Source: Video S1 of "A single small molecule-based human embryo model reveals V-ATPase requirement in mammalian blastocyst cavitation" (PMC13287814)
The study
The authors culture human naïve pluripotent stem cells (nPSCs) under conditions meant to model the human blastocyst, and test what dimethyl sulfoxide (DMSO) does in this system.

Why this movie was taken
It shows the established PALLY protocol without the extra 0.5% DMSO used in its companion, Video S2. In the protocol, about 75 nPSCs are seeded per 400-µm AggreWell microwell in N2B27 with ROCK inhibitor Y-27632. They then get PALLY (PD0325901, A83-01, LPA, LIF, Y-27632) for 2 days, then LPA plus Y-27632 for 2 more. The imaging is label-free oblique brightfield on a Zeiss Celldiscoverer 7 (5× objective, 0.5× tube lens), so no marker reports cell type. The view shows a grid of microwells, nine of them mostly in view; the bright lines are well borders and the diagonals are edges of the pyramid-shaped wells. The methods give one image every 2 h, but no clock or scale bar is printed. The line filmed is not stated for this movie.

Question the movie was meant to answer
How do the cells in each microwell change in arrangement, shape and size during PALLY culture, and how similar are the wells?

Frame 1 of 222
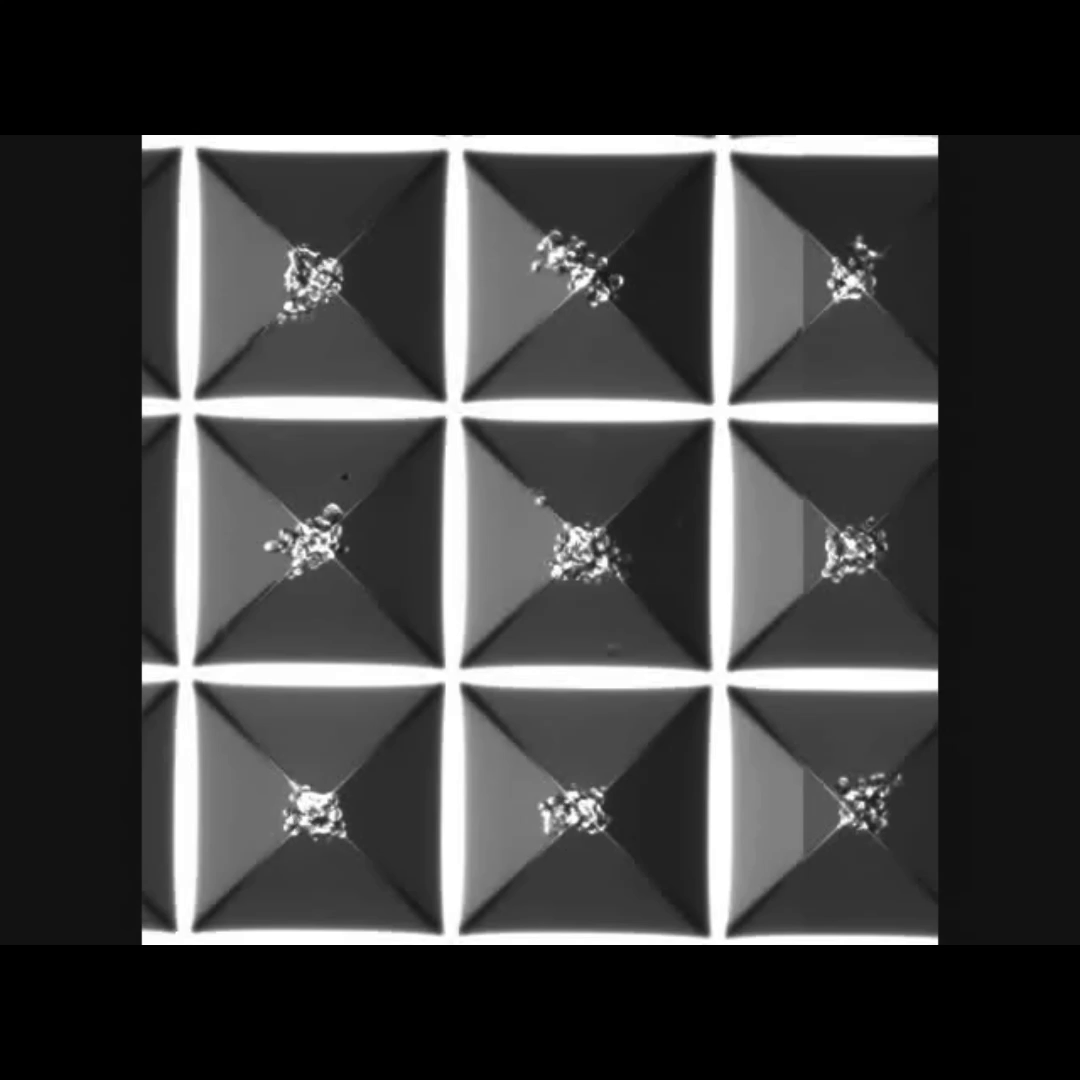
Human naïve pluripotent stem cells resemble the pre-implantation epiblast and, unlike primed cells, can still readily make trophectoderm. PALLY exploits this: PD0325901 blocks MEK-ERK signalling and A83-01 blocks TGF-β/Nodal receptors, releasing the trophectoderm route; LPA dampens Hippo signalling so YAP can act in the nucleus; LIF supports STAT3 signalling; and Y-27632 inhibits ROCK, sparing dissociated cells from contractility-driven death. In other blastoid work, outer cells polarise, seal together as an epithelium and pump ions and water inward to open a cavity, while inner cells stay epiblast-like or form hypoblast. This movie tests how far, and how uniformly, clusters follow that path without added DMSO.

For now the cells have been gathered by the sloping walls but have not built a shared tissue. Individual rounded, refractile cells are still distinguishable, cluster outlines are ragged, and no smooth outer layer or cavity is visible. Adhesion, presumably through E-cadherin, is probably only beginning. The wells already differ: the central cluster is fairly compact with a few stragglers upslope, whereas the one above it is spread out in a chain. Such differences in packing and perhaps cell number could affect later size and timing, unless the cells pull together first.

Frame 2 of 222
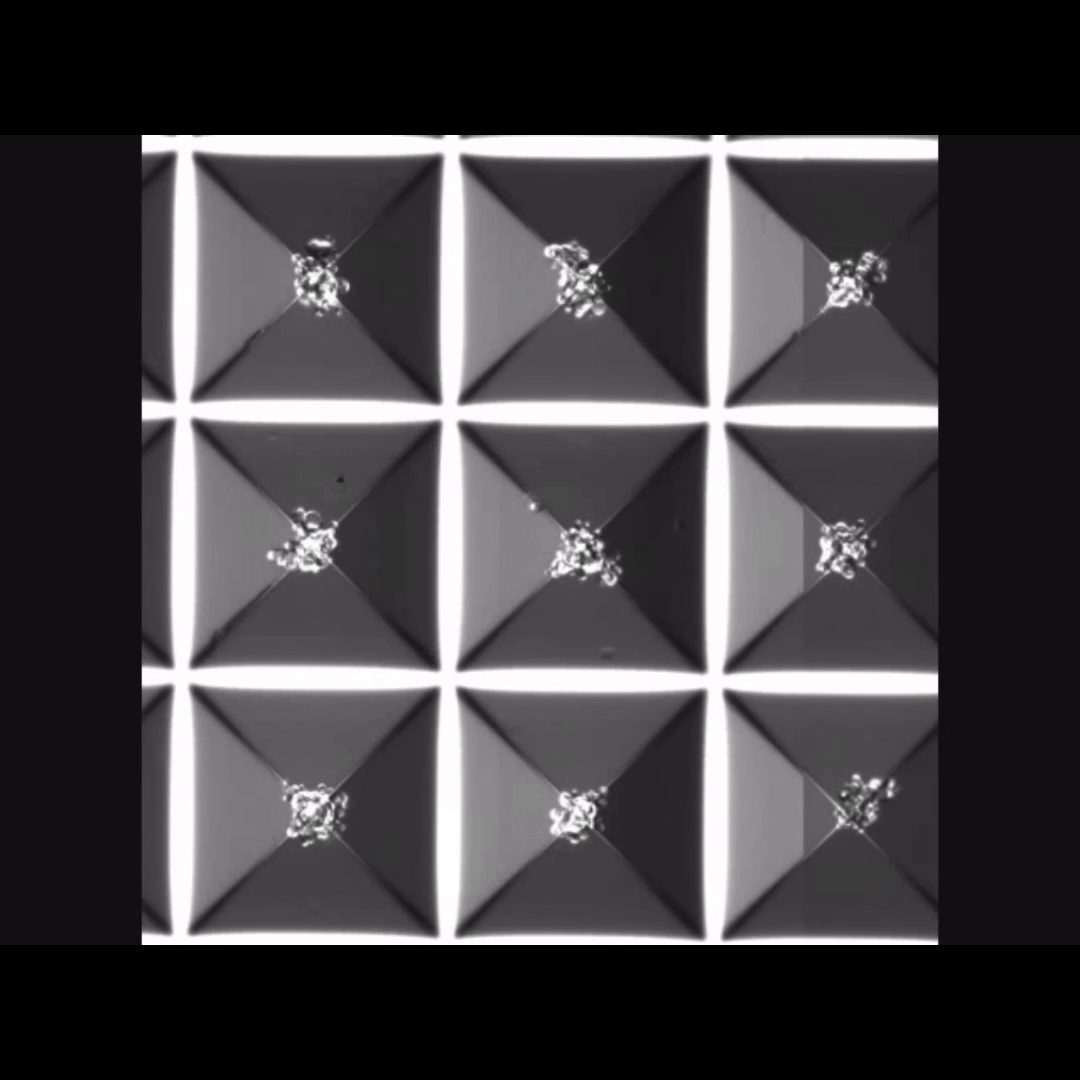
The naïve cells are drawing together into shared aggregates, but still as loose clusters rather than a sealed tissue. The clearest case is the well above the central one, where the stretched chain has shortened and gathered toward the bottom of the pyramid; the cluster below the central one has also become rounder. Cells probably form new cadherin contacts as they meet, while the slopes keep bringing them back together. With ROCK inhibited, cell-cell adhesion and crawling probably do more of this work than strong actomyosin contraction. Passive settling could contribute, although the straggler upslope in the central well has not moved down.

Gathering is uneven: the central cluster now has a small side clump, and the lower-right cluster keeps its arm of cells. Separate refractile cells remain visible everywhere, with no smooth outer layer or cavity. The early differences in packing are therefore shrinking in some wells but not yet erased.

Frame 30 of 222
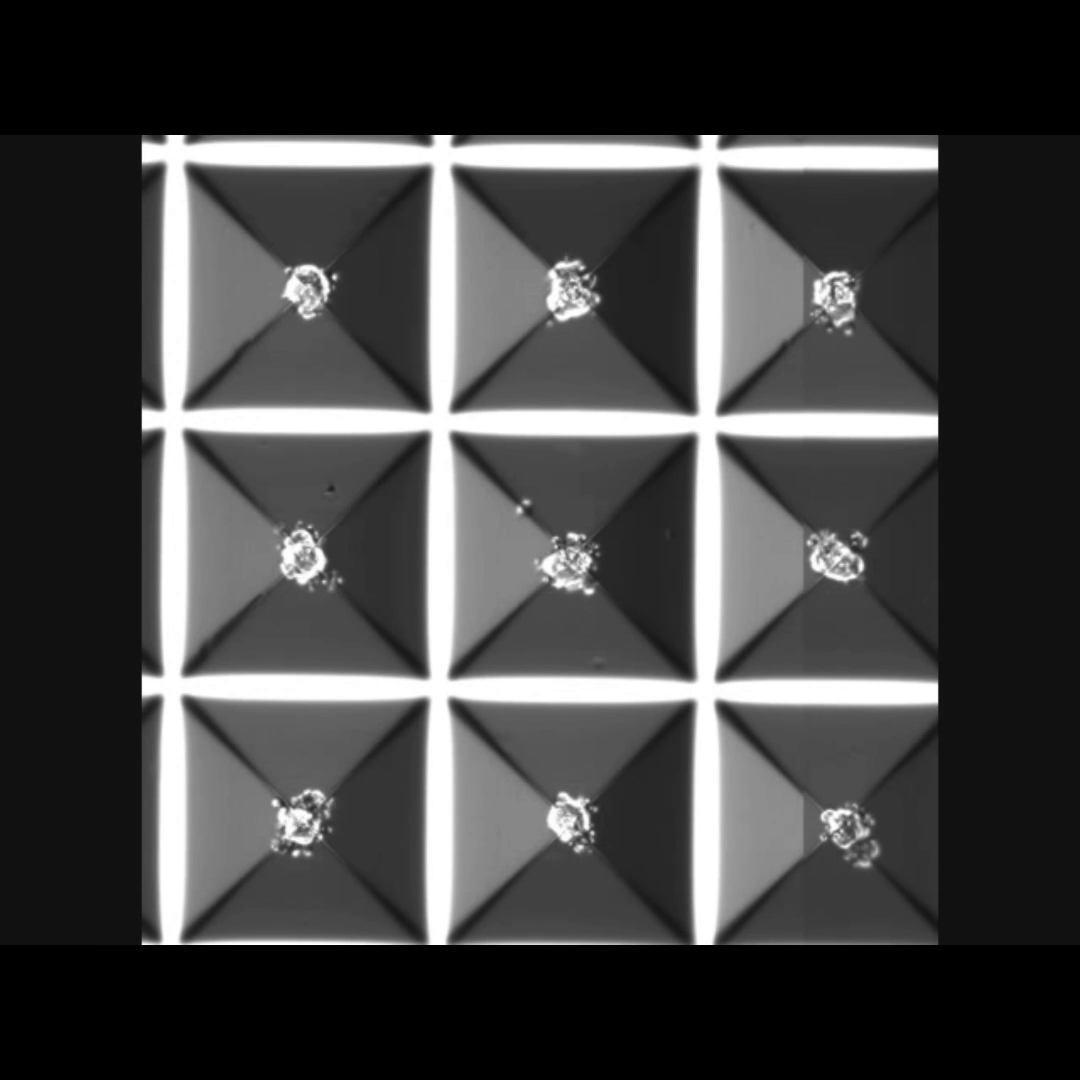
The naïve cells are turning from piles of touching cells into cohesive aggregates. Most wells now hold a denser core in which cells are harder to tell apart, and the upper-left and middle-left cores have rounder, more continuous edges. Gathering came first: the chain above the central well and the central side clump were drawn in early, and slower remodelling followed. Cadherin contacts have probably spread and flattened cells against each other, as in other compacting aggregates. This does not show that the outer cells have polarised or sealed, and no cavity is visible.

Small refractile bodies now fringe most cores. They are probably unincorporated or dying cells and fragments, although blebbing of live cells is possible. Since this loss could offset proliferation, the lack of obvious enlargement does not mean that division has stopped.

The wells have converged in being compact but not in shape. The lower-right aggregate drew in its arm, yet a side lobe persists and changes position, suggesting that weakly integrated cells are still moving around the core.

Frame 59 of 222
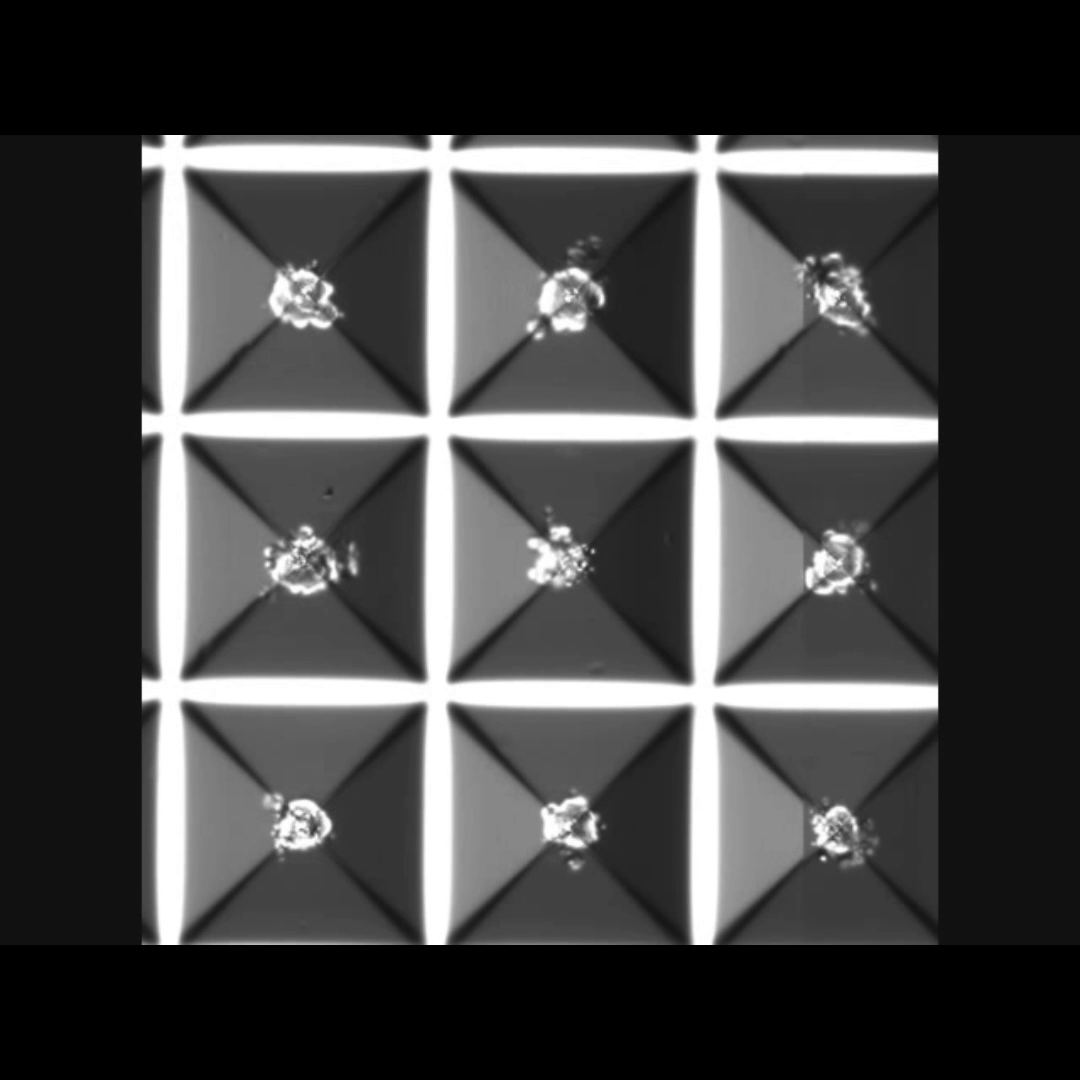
Several aggregates are now growing and sorting healthy tissue from loose material, while others stay small. The upper-left and upper-middle aggregates have broadened gradually into more continuous masses with rounded cells bulging at the edge. Proliferation now probably outpaces loss there, although cell spreading or swelling could contribute. The lower-left aggregate has become rounder and shed much of its fringe, but the lower-right core remains small beside loose bodies.

In the central and upper-right wells, a smoother mass separated from a granular clump partway through the interval, then the two became harder to distinguish as the outlines turned irregular again. Surviving cells probably held together through cadherin contacts and excluded dying or poorly adhesive neighbours, though uneven integration of live cells is possible. Compaction is therefore not a one-way step, and the wells are diverging in size and cohesion.

No cavity is convincing: the cross inside some aggregates is the well's edges seen through the tissue.

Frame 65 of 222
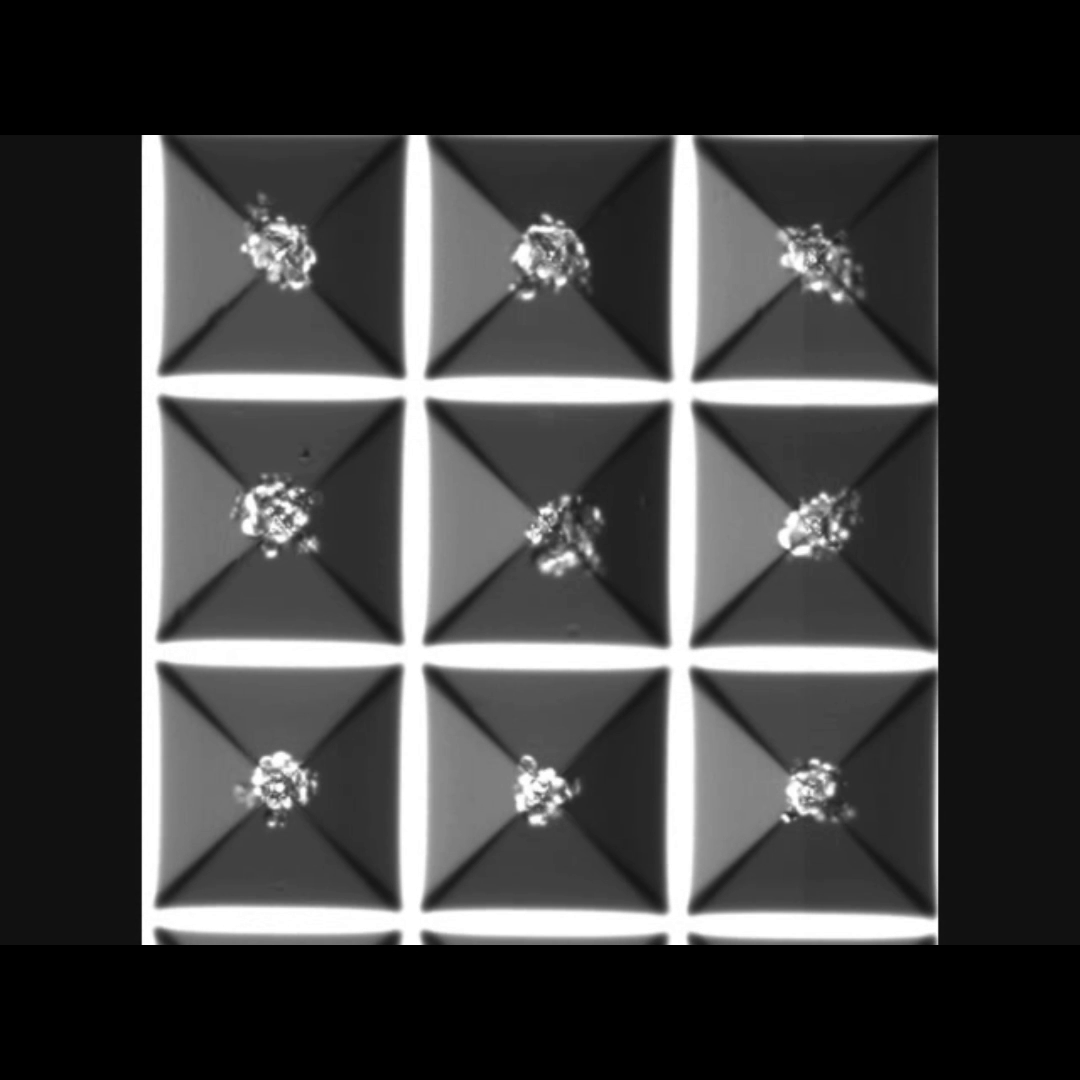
The aggregates have been jostled, and their response shows how weakly some are held together. The whole grid jumps in one step while clusters turn or shift and loose bodies are redistributed, so plate handling, probably a medium change, fits better than coordinated cell migration; the frames cannot show which change.

The central aggregate gives way most: a granular clump stays near the pit while a curved group of cells lies apart on the slope. It holds that arrangement, then the parts come back together as a broader, irregular mass, probably through renewed cadherin contacts and settling. The gap between them was open space, not a cavity. The upper-left aggregate, drawn out by the same jolt, becomes rounder again.

Elsewhere cores survive, but rounded cells stand out around the lower-left aggregate and its fringe is back, so the exclusion noted earlier was not lasting. Its cells may be less tightly compacted, or it may simply have turned. The broader outlines need not mean growth, and no aggregate yet shows a sealed outer layer.

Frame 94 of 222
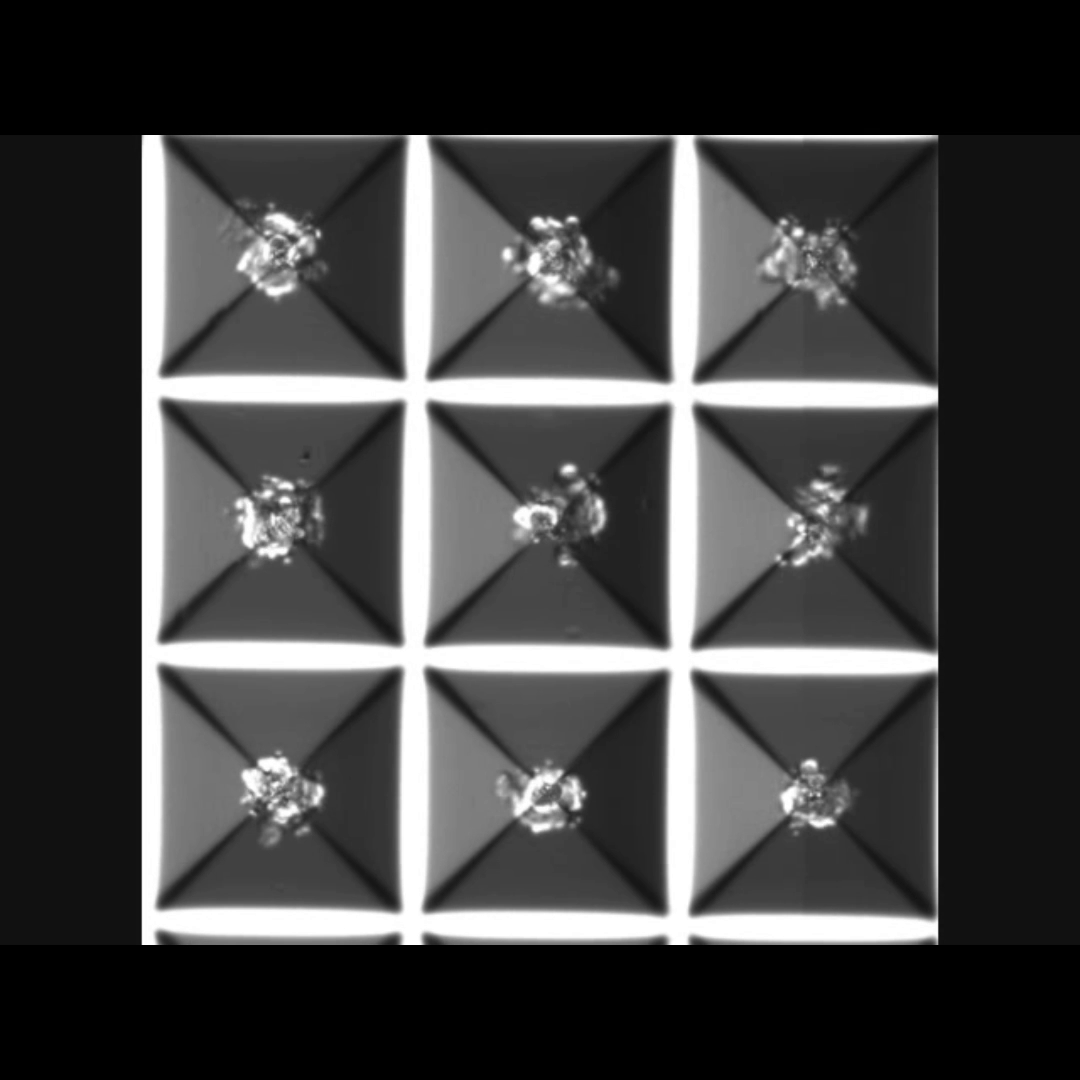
The aggregates are rearranging more than maturing, and the wells are diverging further. The central one regroups repeatedly: its curved group opens away from the granular clump, gathers back, then scatters, and now a compact, bright-rimmed clump sits beside a separate curved band. The reunion I described earlier was therefore temporary. The middle-right aggregate loosens late, changing from a fairly round mass to a ragged one extending upslope, while the upper-right one keeps changing shape. ROCK inhibition probably contributes by lowering the cortical tension that would round an aggregate, leaving weak cadherin contacts to be remade; rolling or uneven survival could also contribute.

The lower-middle aggregate goes the other way, broadening early and then becoming rounder, with a more continuous edge and a lobe left outside. Proliferation with better adhesion is likely, though flattening or swelling could add to its size. The lower-right one stays small and compact.

Bright rims could be early epithelial patches or simply refraction at curved surfaces; none encloses a convincing cavity.

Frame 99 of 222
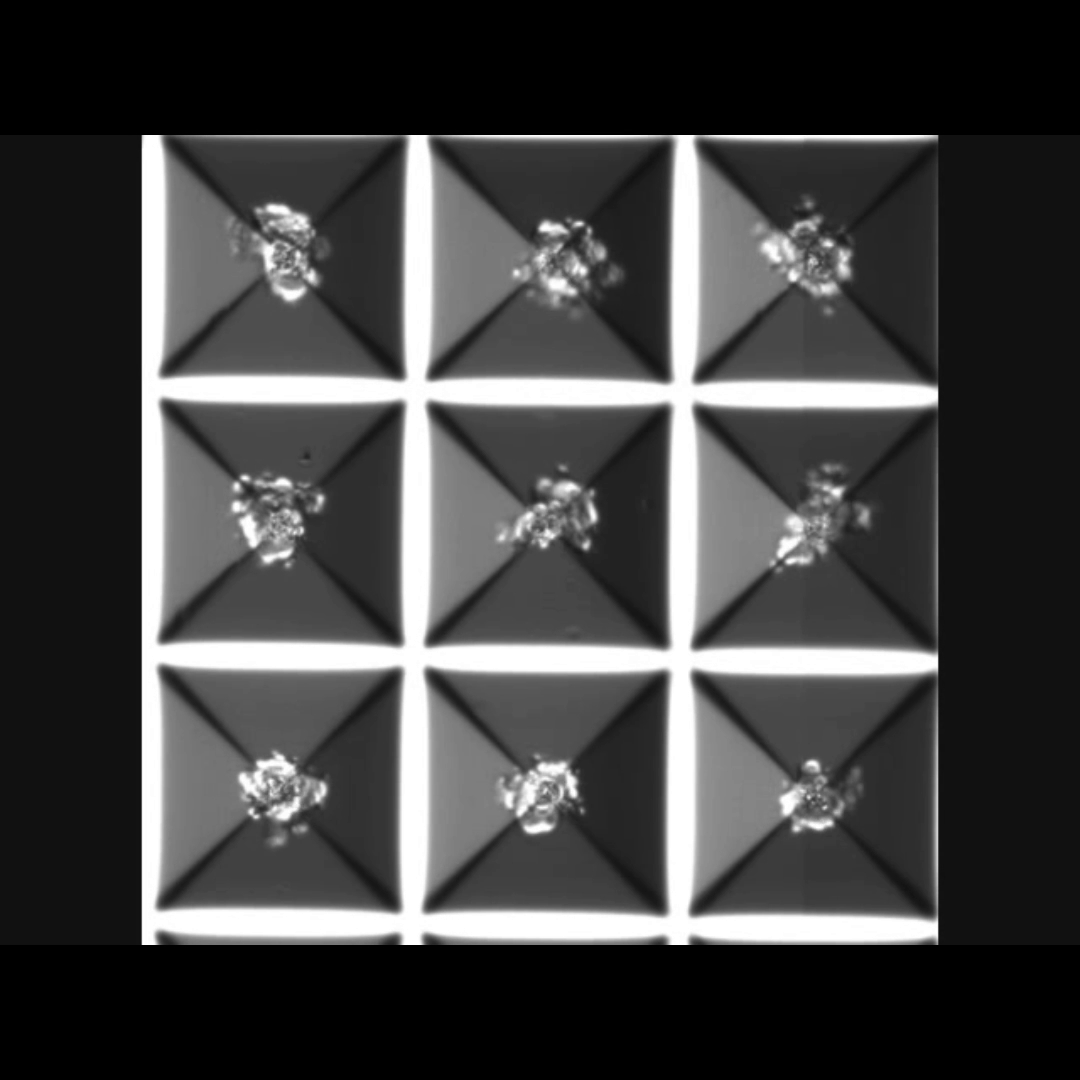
The aggregates are still being remodelled as loosely coupled groups of cells. Several change shape together in what is probably a single 2 h imaging step, with little movement on either side. The well grid stays put, so cell rearrangement or rolling fits better than another plate jolt.

The central parts come together again, and the clump's bright rim disappears, making that rim more likely a transient curved surface than a stable epithelial patch. Meanwhile the middle-left aggregate opens into a granular core beside a curved band of cells, and the upper-left one elongates, with a smooth lobe at one end. Low cortical tension under ROCK inhibition probably lets cadherin-linked groups slide or hinge without the whole aggregate rounding up.

The lower-middle edge has become irregular again, weakening my earlier inference of better adhesion there. Gaps between groups open to the outside, and no cavity is convincing.

